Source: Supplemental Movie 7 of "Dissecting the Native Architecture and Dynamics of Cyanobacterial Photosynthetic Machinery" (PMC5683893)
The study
The authors fuse eGFP to one photosynthetic complex at a time (photosystem I, photosystem II, cytochrome b6f or ATP synthase) in the rod-shaped cyanobacterium Synechococcus elongatus PCC 7942, and use live-cell microscopy to study where the complexes sit in the thylakoid membranes and how they move, with and without intense red light.

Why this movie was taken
It is one of the time-lapses made before red light treatment, for comparison with those made after it. The strain should carry eGFP on the beta subunit of ATP synthase (AtpB), at its native locus. Confocal time-lapse, apparently a single merged panel: green should be eGFP (the tagged complex) and red chlorophyll fluorescence, which marks the thylakoid membranes; overlap looks yellow. The optical section is about 2 µm thick. Recorded for 12 min according to the movie legend; no clock or scale bar is visible, and the frame interval is not given.

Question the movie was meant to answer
How are the tagged complexes and chlorophyll distributed in cells not treated with red light, and does either distribution change over minutes?

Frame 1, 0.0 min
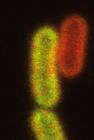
These rod-shaped Synechococcus cells carry out photosynthesis in thylakoid membranes, layered as sheaths beneath the cell envelope around a central cytoplasm that holds the DNA and carboxysomes. In these membranes, photosystems II and I and cytochrome b6f drive electron transport and build a proton gradient; ATP synthase lets protons flow back out of the thylakoid lumen and makes ATP. AtpB belongs to its catalytic head, which faces the cytoplasm, so AtpB-eGFP should mark where the enzyme sits. The movie asks whether it, or chlorophyll, redistributes over minutes without intense red light, giving a baseline for treated cells.

At the start, AtpB-eGFP overlaps chlorophyll along the sides and around the poles of two cells lying end to end, probably recent division sisters, as expected for a thylakoid enzyme. Their proportions vary: some stretches are richer in eGFP and others in chlorophyll, suggesting uneven placement of ATP synthase, although pixel noise contributes. The eGFP in the cell middle could be membrane above and below the midplane, since the section is thicker than the cell, or unassembled AtpB. The neighbour shows chlorophyll in a peripheral band but almost no eGFP; it is probably an untagged cell, making it a useful internal control against autofluorescence and bleed-through. One frame cannot show mobility.

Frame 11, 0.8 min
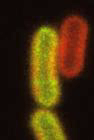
Over this first minute ATP synthase and chlorophyll keep the same overall arrangement: AtpB-eGFP still follows the thylakoid layers along the sides and around the poles, and the untagged neighbour keeps its chlorophyll band with almost no eGFP. Small eGFP-bright spots, such as those at the far pole, come and go between frames, so they are better read as noise than as clusters of enzyme moving or assembling.

The broader pattern lasts. The tagged cell's flank beside the neighbour stays relatively rich in chlorophyll, while the membrane nearer its poles has proportionally more eGFP. This supports some stable unevenness along the thylakoids, but the neighbour's chlorophyll fluorescence probably spills into that flank and exaggerates it. A weaker chlorophyll-rich stretch on the opposite side cannot be explained that way.

A steady pattern does not mean immobile enzymes: individual complexes could exchange places within the membrane without altering the average distribution.

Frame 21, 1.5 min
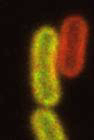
ATP synthase and chlorophyll again show no net redistribution. AtpB-eGFP still follows the thylakoid layers around both tagged cells, and the neighbour keeps its chlorophyll band with almost no eGFP. The eGFP-bright patch now on the flank away from the neighbour was not there in the preceding frames, so it is not evidence that enzyme has gathered there.

The mid-cell thylakoids stay poorer in ATP synthase relative to chlorophyll on both flanks. Beside the neighbour the eGFP-to-chlorophyll ratio at mid-cell is about a quarter below that nearer the poles; on the opposite flank it is lower by roughly a tenth, although its edges flicker from frame to frame. Spill-over from the neighbour can deepen the first dip but cannot cause the second, so a real difference in the proportion of complexes along the cell is likely.

Thylakoids are known from other work to be densely packed with protein, which can slow the movement of large complexes. That could help hold this pattern, but balanced exchange would look the same here.

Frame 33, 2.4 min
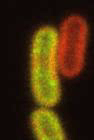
ATP synthase and chlorophyll again keep their overall arrangement, so the unstressed thylakoids show no net reorganisation. The eGFP-bright patch of the last note fades within a few frames, and another appears in the flank just beyond the neighbour's end. Such brief patches do not show ATP synthase collecting at new sites, especially as video compression blurs local differences between eGFP and chlorophyll.

The chlorophyll-rich stretch beside the neighbour persists, though its strength and limits vary. The matching stretch on the opposite flank, near mid-cell, persists too: taken over these frames, its ratio of AtpB-eGFP to chlorophyll is about 15% below that toward the poles. Spill-over would not explain that side, which supports a lower share of ATP synthase in the mid-cell thylakoids, even though any single frame shows it only faintly.

Neither label dims obviously in the tagged cells, so bleaching or loss of pigment is not noticeably altering the baseline so far.

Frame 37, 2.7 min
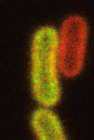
ATP synthase and chlorophyll keep their overall distribution over this brief interval, so the thylakoids still show no net reorganisation. The AtpB-eGFP patch just beyond the neighbour's end breaks into fainter specks, and the chlorophyll-rich stretch on the opposite flank weakens without disappearing. Both changes are within the frame-to-frame flicker, so neither shows enzyme or photosystems moving. The stretch beside the neighbour remains but grades smoothly into the membrane around it, so its sharp limits in the previous frame were probably compression.

Near the tagged cell's far pole, a small part of the central cytoplasm stays low in both labels. It lies inside the thylakoid sheath, where membrane is sparse; a carboxysome, which would exclude both labels, could contribute, but nothing here marks one. The darker specks now seen inside the neighbour fall within two broader chlorophyll-poor regions of its core, one toward each pole, which have been present since the start. The specks are noisy, but the regions probably mark cytoplasm with little membrane.

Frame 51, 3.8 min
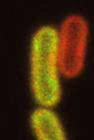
Unstressed thylakoids keep ATP synthase and chlorophyll in the same overall arrangement, with no net redistribution over this minute. AtpB-eGFP patches appear near the far pole beside the neighbour, then on the opposite flank and beyond the neighbour's end. No patch can be followed from one site to another, so these are not migrating groups of enzyme.

The chlorophyll-rich stretch beside the neighbour becomes shorter and more distinct over the last three frames, while the neighbour itself hardly changes; its blocky edges suggest that compression shapes it. Beneath this flicker, the mid-cell membrane has a lower AtpB-eGFP share on both flanks, by about 15% or more on the side away from the neighbour. The eGFP itself is lower at mid-cell than toward the poles, which extra chlorophyll light from a neighbour could not produce.

In the neighbour, the core stays low in chlorophyll toward both poles and higher at mid-cell. The two regions fit cytoplasm with little membrane, and the one near its far pole is now the more distinct; carboxysomes could lie there, but nothing marks them.

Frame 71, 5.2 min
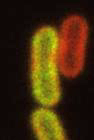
Unstressed thylakoids still hold ATP synthase and chlorophyll in the same overall arrangement, with no net redistribution now more than five minutes into the baseline. The two AtpB-eGFP patches of the last note fade within a couple of frames, and another appears near the far pole beside the neighbour, then weakens. None travels along the membrane, so these remain flicker rather than enzyme gathering.

The chlorophyll-rich stretch beside the neighbour lengthens again straight away and is now weak and mostly confined to the outer edge, so its earlier shortening was not a lasting change. The mid-cell membrane on the opposite flank is just as persistently poor in AtpB-eGFP relative to chlorophyll, about 15% below either end, and no neighbour lies there to spill light into it.

Chlorophyll also slightly outlines the eGFP, its band peaking farther out on both flanks. A wider blur of chlorophyll's longer-wavelength emission would draw its two bands together rather than apart. The offset could mean more ATP synthase in inner thylakoid layers, more chlorophyll fluorescence from outer ones, or some eGFP in the cytoplasm filling the inner edge.

The neighbour's low-chlorophyll regions persist toward both poles, fitting membrane-poor cytoplasm.

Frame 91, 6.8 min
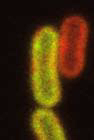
Unstressed thylakoids keep ATP synthase and chlorophyll in the same peripheral sheaths, with no net redistribution nearly seven minutes into the baseline. The bright AtpB-eGFP patch on the opposite flank, toward the far pole, appears only in the latest frame, too briefly to show enzyme gathering.

The membrane near the far pole beside the neighbour is different: individual spots there flicker, but averaged over this minute and a half it stays about a quarter richer in AtpB-eGFP, relative to chlorophyll, than mid-cell membrane on the same flank. That site probably does hold a higher proportion of ATP synthase.

Just along that flank, the chlorophyll-rich stretch strengthens, spans most of the thylakoid band, then weakens again without vanishing. Blurred light from the neighbour must add some chlorophyll signal, but the neighbour lies as close to the far-pole site, and the opposite flank also has its lowest eGFP share at mid-cell. Spill-over alone therefore explains the pattern poorly, and a lower share of ATP synthase at mid-cell fits better.

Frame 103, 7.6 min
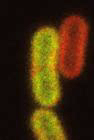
Unstressed thylakoids keep ATP synthase and chlorophyll in the same overall sheaths, with no net redistribution. The bright AtpB-eGFP patch on the opposite flank fades within two frames without moving along the membrane, so it marks no lasting gathering of enzyme.

The chlorophyll-rich stretch beside the neighbour stays in every frame, although its width and edges vary. Nearer the far pole, the same flank is again relatively eGFP-rich in several frames, even though the neighbour lies alongside there too. Spill-over should raise chlorophyll at both sites, so it explains this contrast poorly on its own; a modest difference in the ratio of photosystems to ATP synthase is more plausible.

The opposite flank supports this: its mid-cell membrane keeps an AtpB-eGFP share about 15% below that toward the poles. The stretch looks stronger over the last two frames and reaches inward, but its straight, blocky edge suggests compression exaggerates it, and two frames cannot show photosystems accumulating.

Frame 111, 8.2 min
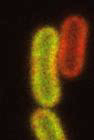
ATP synthase and chlorophyll keep the same overall arrangement, so the unstressed thylakoids still show no net reorganisation past eight minutes. The mid-cell stretch on the opposite flank loses its inward reach at once, then weakens and partly returns along the outer edge, so photosystems were not accumulating there. The stretch beside the neighbour stays chlorophyll-rich in every frame, and the membrane nearer the far pole stays richer in AtpB-eGFP, which again fits a modest, stable difference in their ratio.

The tagged cell's centre is dimmer than its flanks but proportionally richer in eGFP, as it has been in many frames. Membrane above and below the midplane should carry both labels, so my first explanation may not be enough; some unassembled AtpB or detached catalytic heads could add to the cytoplasmic signal. The near-absence of eGFP in the neighbour argues against autofluorescence, but different display scaling of the two channels could also exaggerate the contrast.

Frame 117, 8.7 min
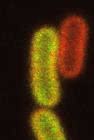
ATP synthase and chlorophyll stay in the same thylakoid sheaths, with no net redistribution in this half minute. Beside the neighbour, the tagged cell's flank remains chlorophyll-rich, while the mid-cell stretch opposite sharpens and then softens within two frames, too fast and blocky to show photosystems moving, although its lower share of AtpB-eGFP remains.

In the current frame AtpB-eGFP is strongest along the inner edge of the flank facing the neighbour, with chlorophyll relatively stronger outside it. Chlorophyll also edges the opposite flank, so a simple sideways offset between channels does not explain both, and a wider blur would move its bands inward, not outward. More ATP synthase in inner thylakoid layers is possible, but cytoplasmic eGFP along the inner edge could look similar.

The centre's eGFP excess is weaker around mid-cell than toward either pole, as it has been throughout, because chlorophyll in the core is higher there. Unassembled AtpB remains possible but need not be greater near the poles.

The second tagged cell keeps a chlorophyll-rich shoulder near its sister, though its extent varies. The untagged neighbour is too far away to explain this by spill-over, which makes some local variation in the ratio of complexes more plausible.

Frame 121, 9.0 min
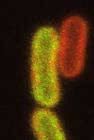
ATP synthase and chlorophyll keep the same overall arrangement at nine minutes, so the unstressed thylakoids still show no net redistribution. The bright AtpB-eGFP streak along the inner edge of the flank facing the neighbour is gone in the next frame, so that streak was flicker. The underlying offset is not: on both flanks the eGFP band still peaks slightly inside the chlorophyll band, which keeps an inner-layer preference of ATP synthase, or some cytoplasmic eGFP, possible.

The chlorophyll-rich stretch on that flank persists, now strongest nearer mid-cell, and the opposite one sharpens and then weakens at its usual site. A small chlorophyll-rich spot also appears at the far-pole shoulder in the last two frames, with eGFP-rich membrane just beside it. The contrast along this flank is therefore patchier than I described, and two frames cannot separate a real local photosystem excess from noise or spill-over.

Toward the sister cell, a spot in the central cytoplasm is low in both labels, fitting a membrane-poor region.

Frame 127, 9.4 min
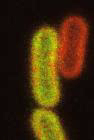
ATP synthase and chlorophyll keep the same arrangement in the thylakoid sheaths, so the unstressed membranes still show no net redistribution. The chlorophyll-rich spot at the far-pole shoulder is gone in the next frame and does not return, so it marked no lasting photosystem excess.

On the flank facing the neighbour, the chlorophyll-rich stretch persists in every frame. It reaches almost to the far pole at first, then draws back toward mid-cell as the membrane nearer the pole again looks richer in AtpB-eGFP. The location recurs but its limits do not, which still fits a modest difference in the ratio of complexes, sampled through noise and spill-over.

The second tagged cell's chlorophyll-rich shoulder looks weaker in the latest frame, but over the interval it still has a lower AtpB-eGFP share than the other side of that cell. The dark cytoplasmic spot I noted toward the sister cell has no fixed outline, yet chlorophyll in the core stays about a tenth lower there than at mid-cell, as it does toward the far pole. That still fits a broader membrane-poor region rather than a discrete body.

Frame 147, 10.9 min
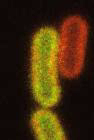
Unstressed thylakoids still hold ATP synthase and chlorophyll in the same overall arrangement near eleven minutes, with no net redistribution and no obvious loss of either signal.

The tagged cell's flank beside the neighbour stays chlorophyll-rich through this interval, while the membrane nearer the far pole is again richer in AtpB-eGFP in several frames. In the current frame the chlorophyll-rich part extends to the inner side of the thylakoid band, where spill-over should be weaker. That slightly favours a real local difference in the ratio of photosystems to ATP synthase, although compression could smear it inward. The opposite stretch changes its edges between frames, but over this minute and a half the mid-cell membrane there keeps an AtpB-eGFP share about 15% below the average toward the poles, so the site is stable even though its outline is not.

The second tagged cell's chlorophyll-rich shoulder partly returns, keeping local variation there possible. The AtpB-eGFP-bright spot in its interior is prominent only in the current frame, so it shows neither enzyme clustering nor accumulation of unassembled AtpB.

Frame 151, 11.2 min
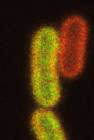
Unstressed thylakoids keep ATP synthase and chlorophyll in the same sheaths, with no net redistribution past eleven minutes. The untagged neighbour also keeps its chlorophyll band and near-absence of eGFP. The tagged cell's flank beside it looks more evenly mixed for one frame, then clearly chlorophyll-rich again, too fast for photosystems to have left and returned in bulk. In the current frame, part of this stretch lies slightly inside the cell edge, where spill-over should be weaker. That again slightly favours a real local excess of photosystems over ATP synthase, although compression shapes its edges.

The second tagged cell's chlorophyll-rich shoulder weakens and then returns, while AtpB-eGFP is now brighter on the opposite side. The shoulder's recurrence modestly supports uneven ratios of complexes, but the eGFP patch is too brief to show enzyme gathering. Isolated chlorophyll-rich specks in the first cell's interior last one frame each, so they do not indicate membranes crossing the cytoplasm.

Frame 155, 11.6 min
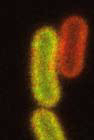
Unstressed thylakoids still hold ATP synthase and chlorophyll in the same peripheral sheaths as the baseline nears its end, so neither shows net redistribution over more than eleven minutes. AtpB-eGFP patches near the sister-facing pole, and in the second tagged cell, last about one frame each, too briefly to show enzyme gathering.

On the flank beside the neighbour, the chlorophyll-rich stretch lies along the outer edge and then appears farther inward, toward mid-cell. Its inward part now ends in straight, blocky edges, so compression probably shapes it, and I gave its inner position too much weight as evidence against spill-over. The membrane nearer the far pole stays AtpB-eGFP-rich along its inner side in all three frames, which keeps a modest local difference in the ratio of complexes plausible.

The second tagged cell's shoulder weakens again. Overall, the average distribution is stable, but individual complexes could still be exchanging places within the membranes.

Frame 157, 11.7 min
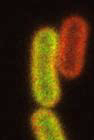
Unstressed thylakoids hold ATP synthase and chlorophyll in the same peripheral sheaths in this interval, so the baseline shows no net redistribution over nearly twelve minutes. On the flank beside the neighbour, the blocky inward part of the chlorophyll-rich stretch is gone at once, confirming that it was not photosystems spreading inward. What remains is a smoother band toward the outer edge, where spill-over from the neighbour adds most. Spill-over does not reach the opposite flank, where mid-cell also keeps the lower AtpB-eGFP share.

Nearer the far pole, the same flank stays AtpB-eGFP-rich although the neighbour lies alongside. This contrast has recurred often enough to keep a modest difference in the ratio of complexes plausible. The second tagged cell's chlorophyll-rich shoulder is still present, but its straight streaks are probably sharpened by compression.

The neighbour's core stays slightly low in chlorophyll toward both poles, which fits membrane-poor cytoplasm. How freely individual complexes move remains unanswered; bleaching a patch and watching its recovery would test that.

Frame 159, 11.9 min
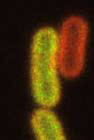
Unstressed thylakoids end the baseline with ATP synthase and chlorophyll in the same peripheral sheaths, so neither shows net redistribution over about twelve minutes. The chlorophyll-rich stretch beside the neighbour is now shorter and again reaches inward, with AtpB-eGFP-rich membrane on either side along the inner thylakoid band. Its inward end is blocky, so this is no sign of photosystems moving.

Chlorophyll haze fills the gap between the cells about as strongly toward the far pole as beside this stretch. Spill-over is therefore similar at the two sites and cannot readily explain why only one is poor in AtpB-eGFP. The opposite flank, also poorer in AtpB-eGFP at mid-cell, makes a real difference in the ratio of complexes the better reading.

The second tagged cell's chlorophyll-rich shoulder loses its streaks but still has a clearly lower AtpB-eGFP share than the other side, so uneven ratios are not confined to the cell beside the neighbour. The baseline supports a stable average arrangement, but does not show whether individual complexes are mobile or fixed.

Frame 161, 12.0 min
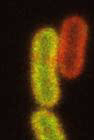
Unstressed thylakoids keep ATP synthase and chlorophyll in the same peripheral sheaths through the last frame, with no net redistribution and no obvious dimming of either signal over the 12-minute baseline.

The extra AtpB-eGFP brightness on either side of the chlorophyll-rich stretch evens out within seconds, so that part was flicker. The stretch itself remains beside the neighbour. On the opposite flank the current frame is chlorophyll-rich nearer the far pole as well as at mid-cell, but over the whole baseline the lower AtpB-eGFP share centres on mid-cell. There it averages about 14% below the membrane toward the poles, because eGFP falls as chlorophyll slightly rises, and spill-over cannot explain it. The mid-cell thylakoids of this cell therefore probably hold fewer ATP synthases per photosystem.

The central cytoplasm again looks proportionally richer in eGFP along much of the cell, which could include some unassembled AtpB, though display scaling remains an alternative. The chlorophyll-rich speck inside the second tagged cell appears only now, so it shows no reorganisation.

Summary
In these Synechococcus cells, thylakoid membranes form sheaths beneath the envelope. Photosystems and cytochrome b6f build a proton gradient there, and ATP synthase uses it to make ATP. If the strain is as described, AtpB-eGFP marks ATP synthase; chlorophyll fluorescence marks mainly the photosystems.

At 0.0 min both signals overlap along the flanks and around the poles of two tagged cells lying end to end. A neighbour shows a chlorophyll band but almost no eGFP, so it is probably untagged. This arrangement is still present at 3.8, 8.2, 11.2 and 12.0 min, and neither signal in the tagged cell differs by more than about 4% from the start, although rescaling before publication could hide bleaching.

Local eGFP-rich patches, such as those at 3.8 min, came and went without travelling along the membrane, so they do not show enzyme gathering. Beneath this flicker, the tagged cell's mid-cell thylakoids had a lower eGFP-to-chlorophyll ratio than those toward the poles on both flanks, throughout the movie. The unstressed thylakoids therefore kept a stable but uneven average organisation, which does not mean their complexes were immobile.

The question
The movie answers this for the average distribution. ATP synthase and chlorophyll share the peripheral thylakoid sheaths, with a weaker signal in the central cytoplasm, and neither shows net redistribution over 12 min without red light; 0.0, 3.8, 8.2, 11.2 and 12.0 min show this. Their ratio varies along the membrane: at mid-cell it is about 14% lower than toward the poles on the flank away from the neighbour, and about 22% lower beside it, where spill-over contributes. Some local ratios drifted by 10-15% over the movie, such as a rise on the opposite flank toward the sister cell. These small, mixed changes cannot be separated from compression or slight tilting. Balanced exchange of complexes would be invisible, the 81 distinct images (each shown twice) are about 9 s apart, and two tagged cells, one only partly in view, cannot represent a population. The effect of red light needs the treated movies.

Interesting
1. ATP synthase is relatively scarce at mid-cell in the fully visible tagged cell (for example 2.4, 5.2, 7.6 and 10.9 min). The eGFP itself dips there while chlorophyll rises, on both flanks, so spill-over alone cannot cause it. Confidence is high that the pattern is stable in this cell and low that it is general: ATP synthase is reported as relatively even in mature thylakoids [PMC8190092]. Stable pockets of differing photosystem I to II ratio are known in this species [PMC8154081] and could also alter the chlorophyll signal. Mapping ratios in many isolated cells of known length would test whether it accompanies growth or division.

2. The eGFP band peaks slightly inside the chlorophyll band on both flanks, and the cell's centre is proportionally richer in eGFP (8.2 and 12.0 min). Wider blur of chlorophyll would shift its bands the other way. ATP synthase could favour inner thylakoid layers, outer layers could dominate chlorophyll fluorescence, since photosystem II is relatively enriched there [PMC8154081], or some AtpB could be unassembled in the cytoplasm. Confidence in any one is low. Immunogold labelling, cell fractionation and native gels probed for eGFP would separate them.

3. The neighbour's core is lower in chlorophyll toward both poles than at mid-cell throughout (clearest at 2.7 and 3.8 min), and the tagged cell's core shows the same. These could be membrane-poor cytoplasm holding DNA, carboxysomes or storage granules. Confidence is high that the regions persist and low about their contents. A DNA dye, a tagged Rubisco, a polyphosphate dye or electron tomography would distinguish these.

